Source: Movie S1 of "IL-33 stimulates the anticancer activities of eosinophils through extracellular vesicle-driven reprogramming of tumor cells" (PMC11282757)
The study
The authors grow mouse eosinophils from bone marrow, stimulate them with IL-5 (Eo5) or IL-33 (Eo33), and test how the extracellular vesicles (EV) they release act on tumor cells.

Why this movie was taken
It is the Eo5 condition of an on-chip co-culture; a companion movie uses Eo33. Eosinophils were pre-labelled with Bodipy FL C16, a green fluorescent fatty acid that enters cell lipids, so that the EV they make are green. B16.F10 mouse melanoma cells were not given the dye. The two cell types were loaded in Matrigel in separate chambers of a chip, connected by arrays of microchannels. Single panel, bright field (grey) overlaid with the green channel; the imaged region is marked only in a paper figure and is probably the tumor cell chamber. One frame every 20 min, 68 frames, 1360 min in total; the clock in the frames is h:min. Scale not stated.

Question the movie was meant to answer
Does green signal from the labelled eosinophils reach the tumor cells, and if so, when and where?

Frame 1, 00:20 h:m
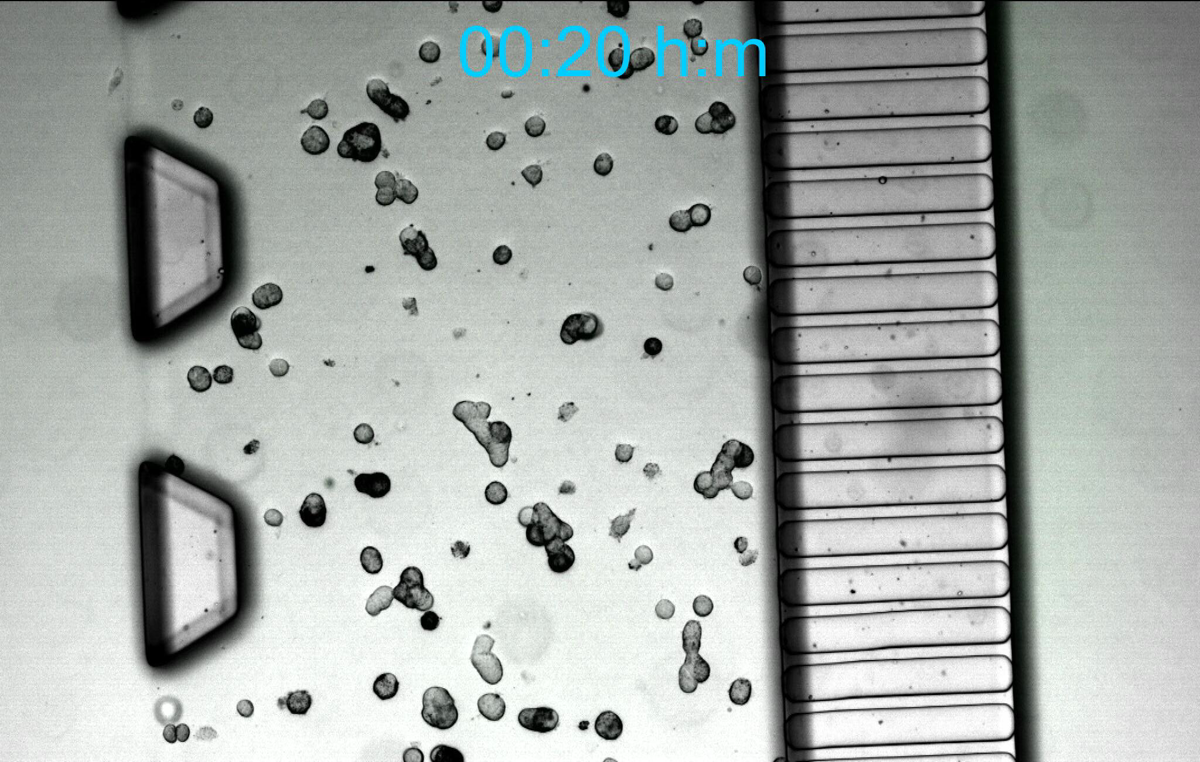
B16.F10 melanoma cells probably fill this chamber, held in Matrigel between the posts on one side and the microchannel array on the other. Past the channels should lie the IL-5-stimulated eosinophils, whose membranes and lipid stores carry Bodipy FL C16. Eosinophils, like most cells, shed vesicles, either budding them from the plasma membrane or releasing them from multivesicular bodies. Labelled vesicles could diffuse through channels and gel, then bind tumor cells, fuse with them or be endocytosed. The experiment asks whether the tumor cells acquire Bodipy this way, but the label follows lipid rather than vesicles alone: free fatty acid, lipoprotein-bound dye, debris or a migrating eosinophil could also deliver it.

At 20 min the tumor cells look freshly embedded: most are rounded, alone or in small clumps, with few protrusions, as expected before they have gripped and remodelled the matrix. Several are much darker than their neighbours, probably from melanin, which B16 cells can make, though dying or out-of-focus cells could look similar. Smaller ragged bodies are probably debris or damaged cells. No tumor cell shows clear Bodipy signal, and no labelled eosinophil is recognizable in the chamber or channels. A faint Bodipy haze already lies just beyond the channels, so some label is present on that side from the start, but any detectable transfer to tumor cells has yet to occur.

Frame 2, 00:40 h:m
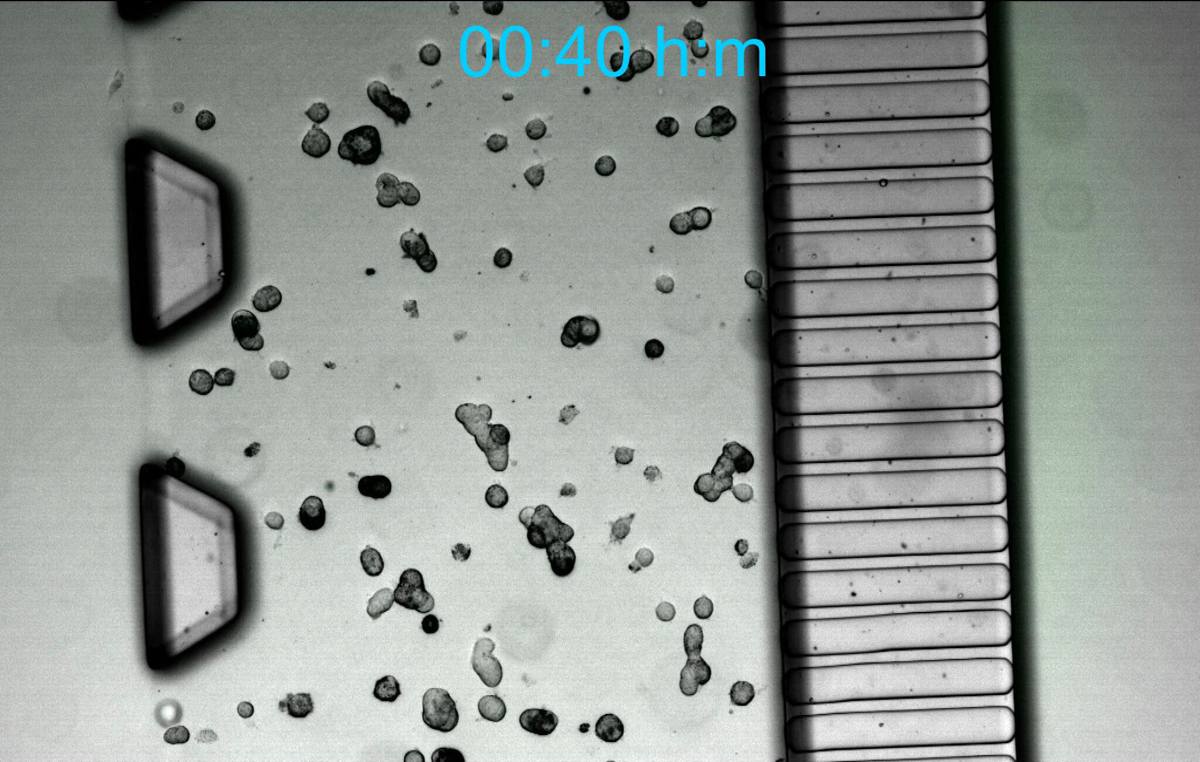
The melanoma cells are still settling into the matrix: they keep their places, apart from a small shift shared by the whole field, and most stay round. Two small groups have tightened. The dark cluster near the upper end of the channel array lost its separate lobes, and a touching pair below the lower post now looks like one body. Cell-cell adhesion with cortical actomyosin tension probably pulls them together, though a rotation or focus change could look similar. Fine projections on a few single cells may be early probing of the gel.

Bodipy signal is now slightly stronger as a diffuse haze just beyond the channels, on the presumed eosinophil side. It resolves into no cells or particles, so it could be out-of-focus labelled eosinophils, released vesicles, free dye or a background change. No tumor cell has clearly gained Bodipy, so there is still no evidence of transfer.

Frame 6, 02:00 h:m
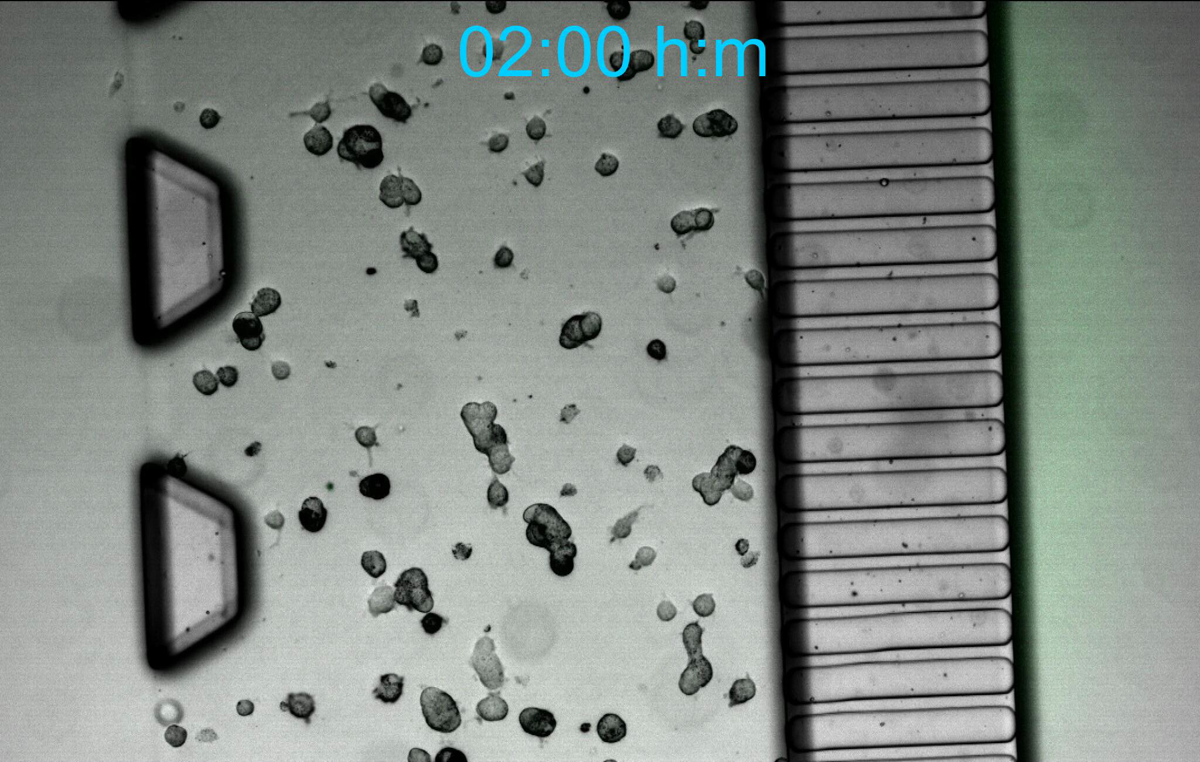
The melanoma cells have begun to grip the matrix. Several single cells now send out thin processes: one beside the upper dark cluster, another midway between the posts and channels, and one beside the lower post that trails a fine tail. These are probably actin-driven protrusions testing integrin contacts with Matrigel proteins such as laminin. Touching cells also continue to round up together, smoothing their outlines as adhesion and cortical tension reduce free surface. Bodies stay almost in place, so this is anchoring more than migration.

Beyond the channels, Bodipy signal has risen steadily over 80 min while the tumor side has not, which makes a field-wide background change less likely. Labelled lipid is probably accumulating there, as vesicles, free or protein-bound dye, or out-of-focus eosinophils; the featureless haze cannot separate these. The haze stops at the channel mouths, though thin channels might hold too little dye to see. One tiny labelled speck lies in the gel near the lower post, but on no tumor cell, so uptake is still not evident.

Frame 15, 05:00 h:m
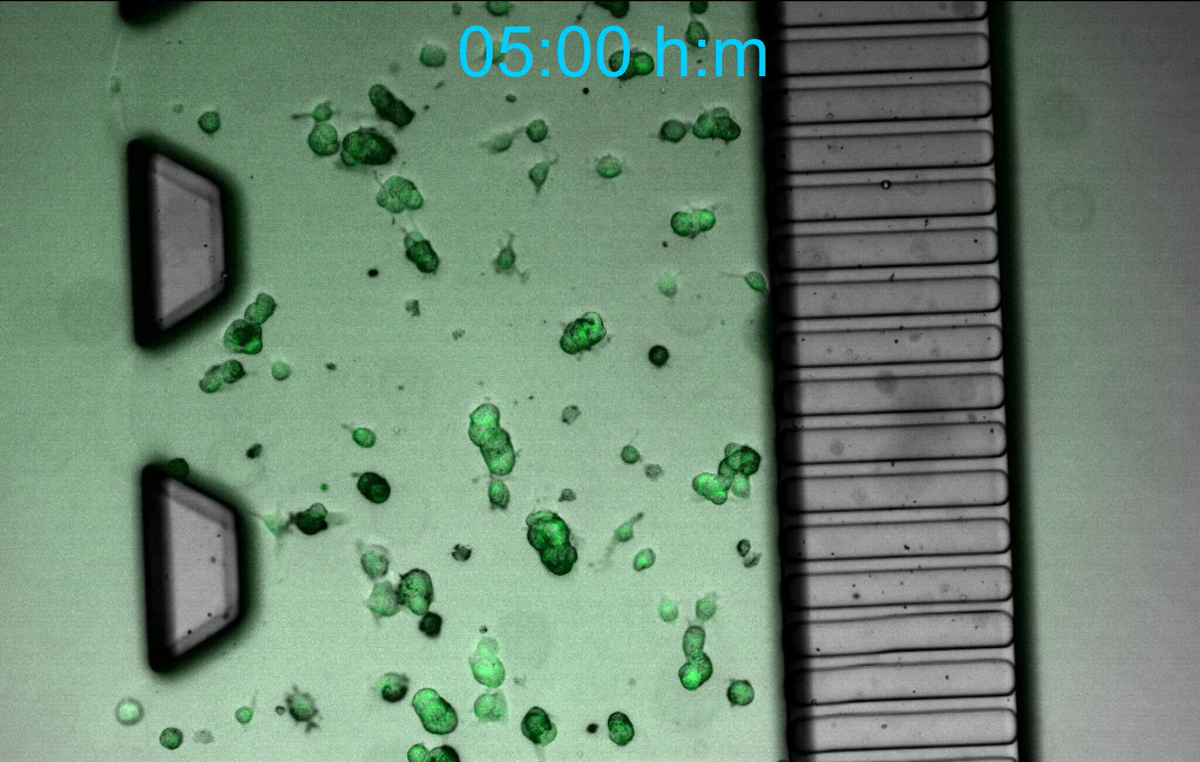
The melanoma cells are now taking up Bodipy-labelled lipid. From about 2 h 40 min diffuse signal enters the gel at the lower end, first in the corner beside the lowest channels, then spreads toward the posts and the upper end, where it reaches half its peak about 40 min later. Lower cells start to exceed the gel by about 3 h 20 min, many upper ones only after 4 h. By 5 h roughly seven in ten cells or clumps are brighter than the surrounding gel, so they bind or internalize label rather than merely sitting in haze. Several ragged bodies stay dim, suggesting that intact cells take it up best; compact dark ones are dim too, though there melanin could hide signal.

This graded arrival, without recognizable labelled eosinophils, points to a soluble or sub-resolution carrier. Endocytosed vesicles would fit, but so would free or protein-bound fatty acid, which cells import and store quickly. The haze across the channels peaks near 2 h 40 min to 3 h, then falls as the tumor side rises, consistent with redistribution. However, the visible channels never fill and no even front leaves their mouths, so the label may have come along the chamber or through channels outside the field. Meanwhile, a dark cell beside the lower post has spread into an elongated shape, continuing matrix attachment.

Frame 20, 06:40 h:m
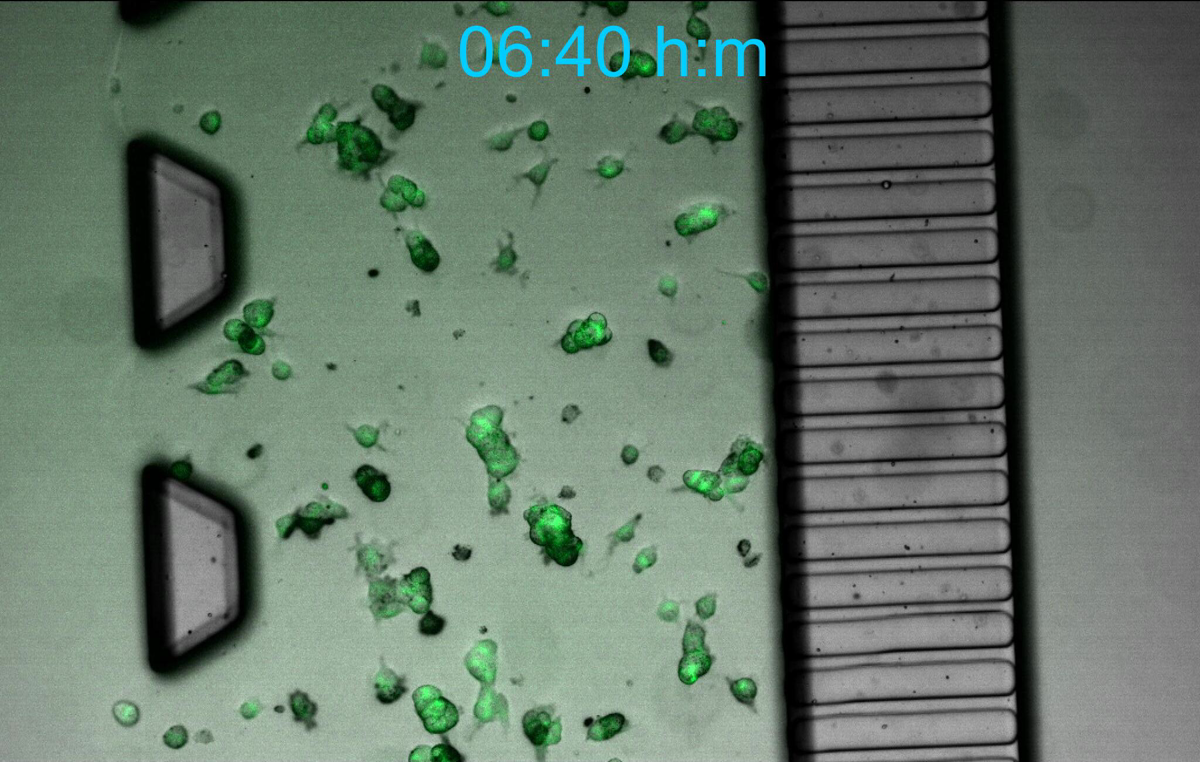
The melanoma cells keep gaining Bodipy while the gel around them loses it. The haze falls on both sides of the channels until about 6 h and then levels off; the gel empties first in the lower channel-side corner, where label had arrived first, and stays strongest toward the posts, as a passing pulse would do. Over the same interval label held by cells rises by nearly a fifth and they stand out more sharply. Bleaching would dim cells too, so label is probably being cleared from the gel by diffusion and uptake while trapped inside cells. Bright patches strengthen in several clusters, notably the large one near mid-chamber. Endosomes holding vesicles could produce these, but so could fatty acid esterified into membranes and lipid droplets, or simply overlapping cells; human melanoma lines fed Bodipy FL C16 directly, without vesicles, pack it into lipid droplets (PMC10238408).

Attachment also advances: the upper dark cluster draws closer to its neighbour and grows spiky processes, and the cell beside the lower post keeps reshaping its extensions. A compact dark, dim cell near the channels becomes angular by 6 h 40 min, so it is probably alive and melanin may mask its dye.

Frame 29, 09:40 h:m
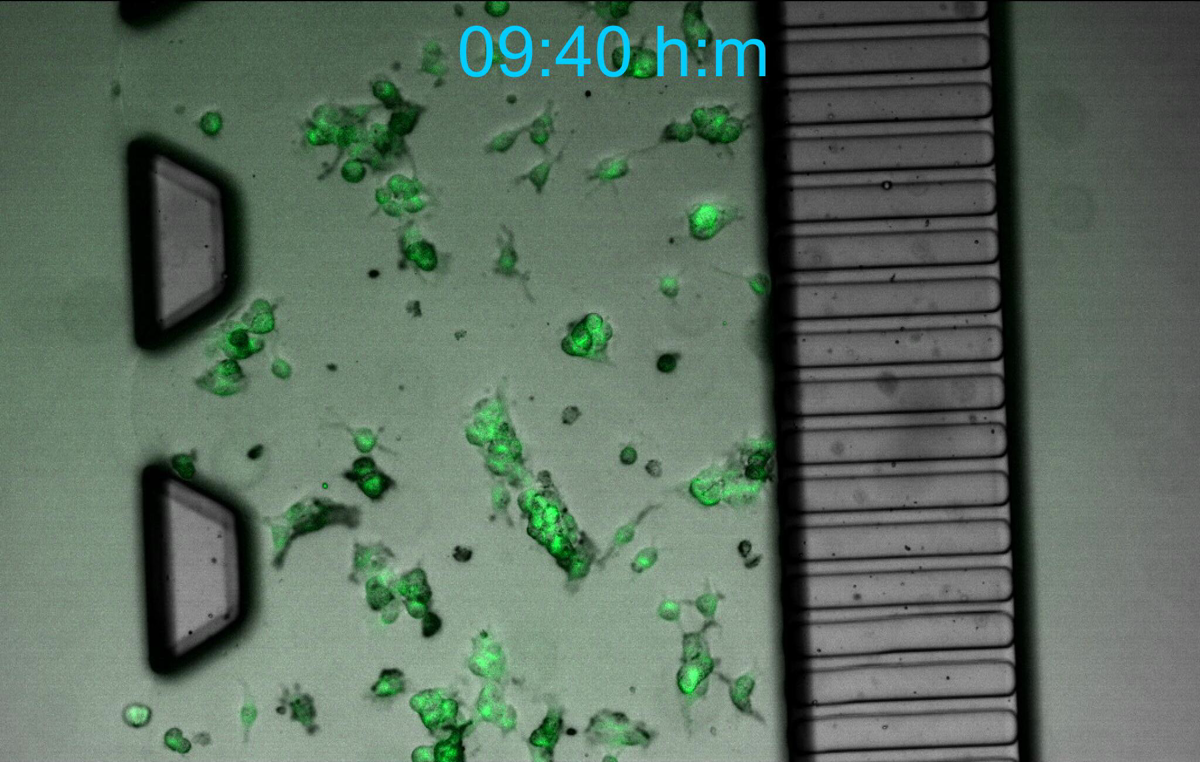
The melanoma cells are now linking into multicellular strands while spreading in the matrix. The two large mid-chamber groups first bridge the gap with a thin process, then the lower one lengthens toward the upper, and by about 8 h 40 min they nearly form one chain. The upper dark cluster similarly loosens and joins its neighbours. Protrusions probably pull on shared matrix and on each other until cell-cell adhesions form; division could add cells, but I cannot identify one. The cell beside the lower post repeatedly extends and retracts a broad process, so its grip is still exploratory.

The gel haze now stays nearly level, yet cell-held Bodipy grows by about 40% over the 3 h. Spreading and thinning of dark clusters must uncover some label that thickness and melanin had hidden, but isolated pale cells also brighten, so slow uptake from the gel probably continues after the main pulse. Ragged bodies remain dim and motionless, as debris should. Beyond the channels the haze begins to rise again from about 7 h 20 min and roughly doubles by 9 h 40 min, although the gel does not follow.

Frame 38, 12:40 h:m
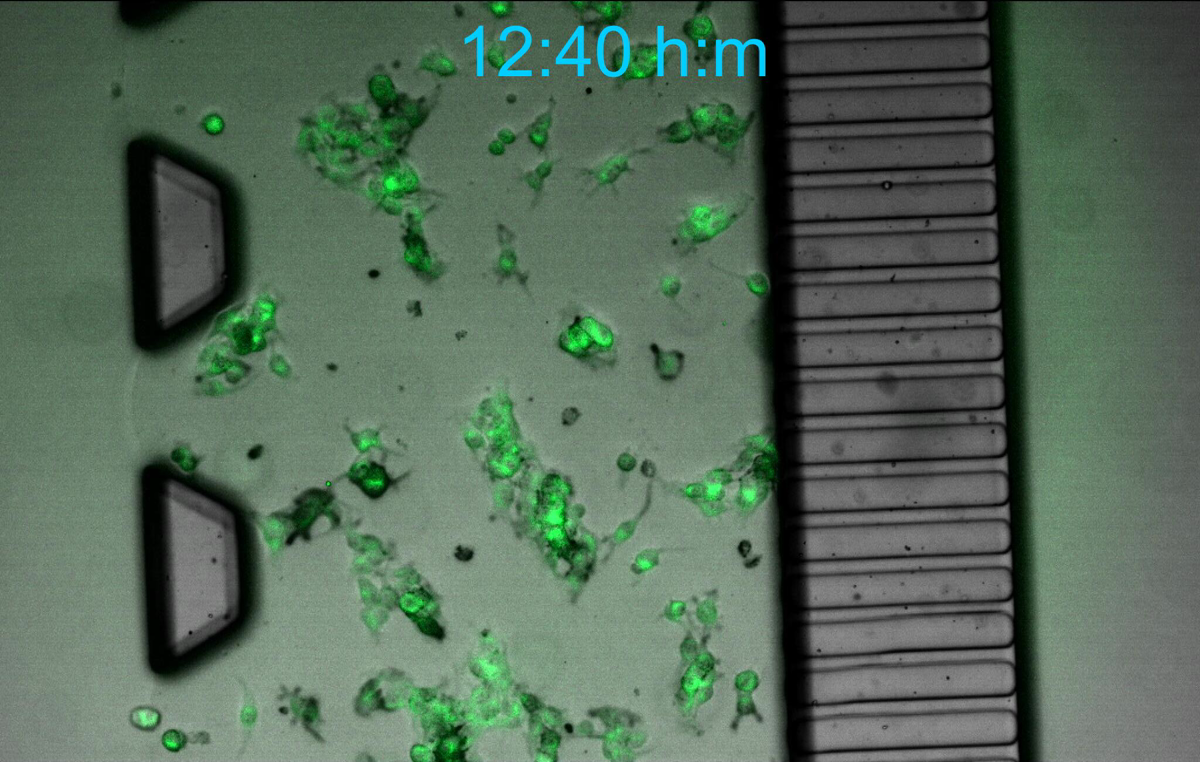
The melanoma groups are now flattening and merging into loose multicellular networks. The upper cluster spreads, then joins the rosette and dark cell below it by about 11 h 40 min, while groups at the lower end become nearly continuous. The dark cell beside the lower post keeps remodelling its processes and reaches toward the neighbouring dark pair. Adhesion to the matrix probably now competes with the tension that once kept these groups compact. The compact dark cell near the channels elongates and spreads, confirming that it is alive. Cells are also dividing: in the upper chamber two neighbouring slender cells round up by about 11 h 40 min, and each is a pair of touching bodies by 12 h 40 min. Two cells near the lower channels round up as well, one from about 11 h, the other by 12 h.

Beyond the channels the Bodipy haze more than doubles, climbing steeply from about 11 h, so release or fluid movement supplies more label than a single pulse would. The gel stays almost level. Tumor cells still gain label slowly, by about a third over the 3 h, with brighter patches in several groups; because this continues an earlier trend and cells at the channel mouths do not lead, it is not evidence of a separate second transfer.

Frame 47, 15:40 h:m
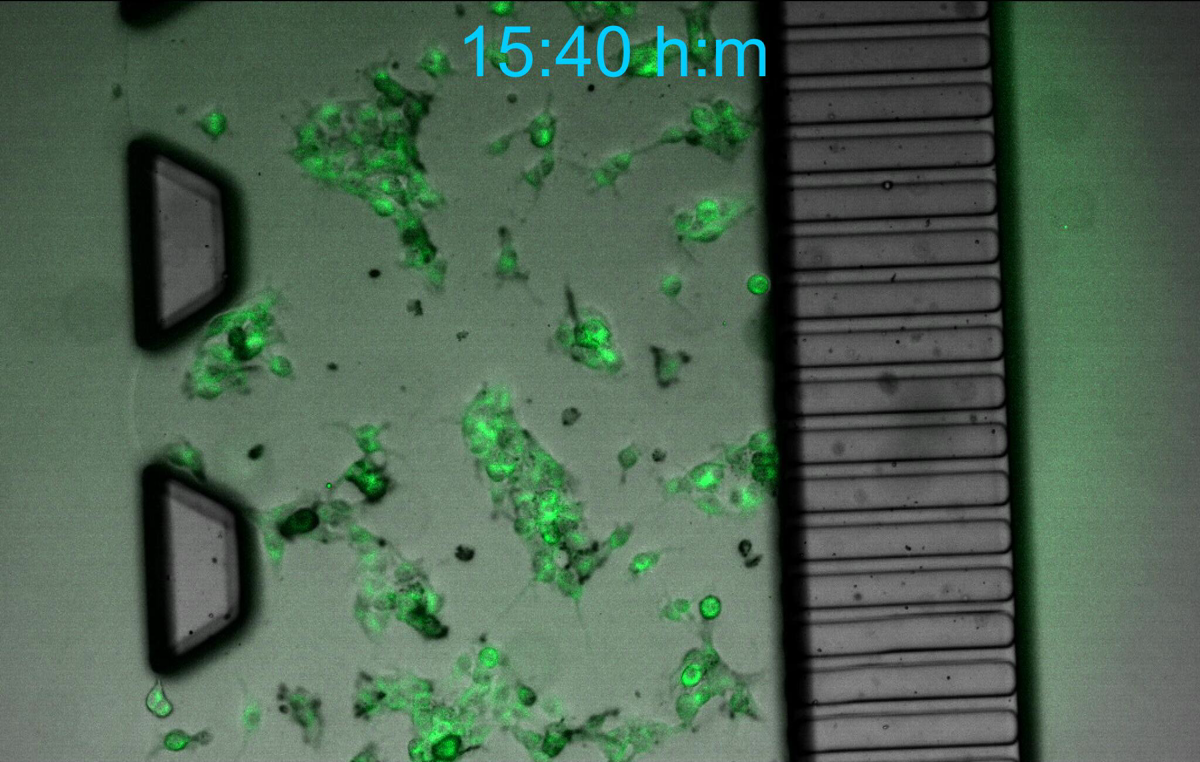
The melanoma groups are flattening into cohesive, sheet-like networks as cells divide. The upper cluster spreads until individual cells can be told apart, and the two mid-chamber groups now form one continuous strand. A compact group near mid-chamber loosens and extends a dark process from about 14 h 20 min, so matrix adhesion and protrusion probably now outweigh the tension that kept these groups compact. Near the lower channels two rounded cells each become a pair of smaller bodies by 13 h and 13 h 20 min, probably divisions, and another cell rounds up by about 14 h, without a visible split by 15 h 40 min. The dark cell beside the lower post sends out a long process, reaches the neighbouring dark pair by 15 h, then contracts to a smooth oval, which could be mitotic rounding or simple retraction.

Bodipy looks more even across the groups as the brightest patches soften. Thinning alone could do this, as could lipid trafficking or dilution by division. Beyond the channels, haze peaks near 14 h 20–40 min and then partly falls, but gel and cells brighten in the same two frames, so part of the peak is probably an imaging fluctuation. Occasional labelled specks appear there, possibly aggregates or cell fragments. Tumor cells end only slightly more labelled than at 12 h 40 min, so a second transfer remains unsupported.

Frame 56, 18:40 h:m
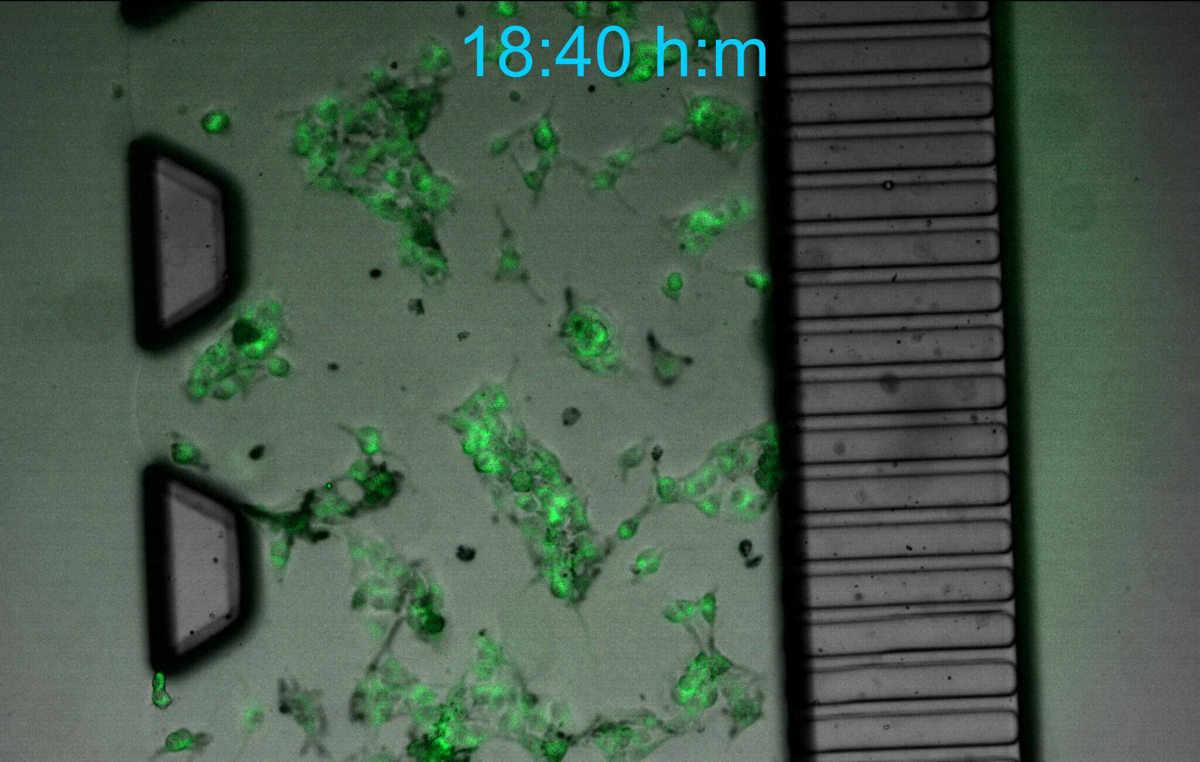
The melanoma groups are now being tied together by bridging cells, while at least one cell divides and Bodipy stays inside them. The rounded cell near the lower channels splits into two touching bodies at 16 h 20 min, and these then spread, so its rounding was mitotic. The dark cell beside the lower post re-spreads by 16 h 20 min, then stretches until, by 17 h 40 min, it reaches along the post on one side and, through paler labelled cells, toward the neighbouring dark pair on the other. No daughters emerge from it, so retraction fits better than division, though overlap could hide one. The group below sends a long process to the lower-end network by about 17 h 40 min, and small cells bridge the mid-chamber strand and the group at the channel mouths. Protrusion followed by adhesion probably builds these links. A round labelled cell below the lower post, which had begun to spread, attaches to its tip by about 18 h.

Beyond the channels, Bodipy haze declines overall, and at the end gel and cells dim slightly with it, probably in part an imaging change. Tumor cells stay distinctly labelled without a clear delayed rise, which favours retention of earlier label over a second detectable transfer.

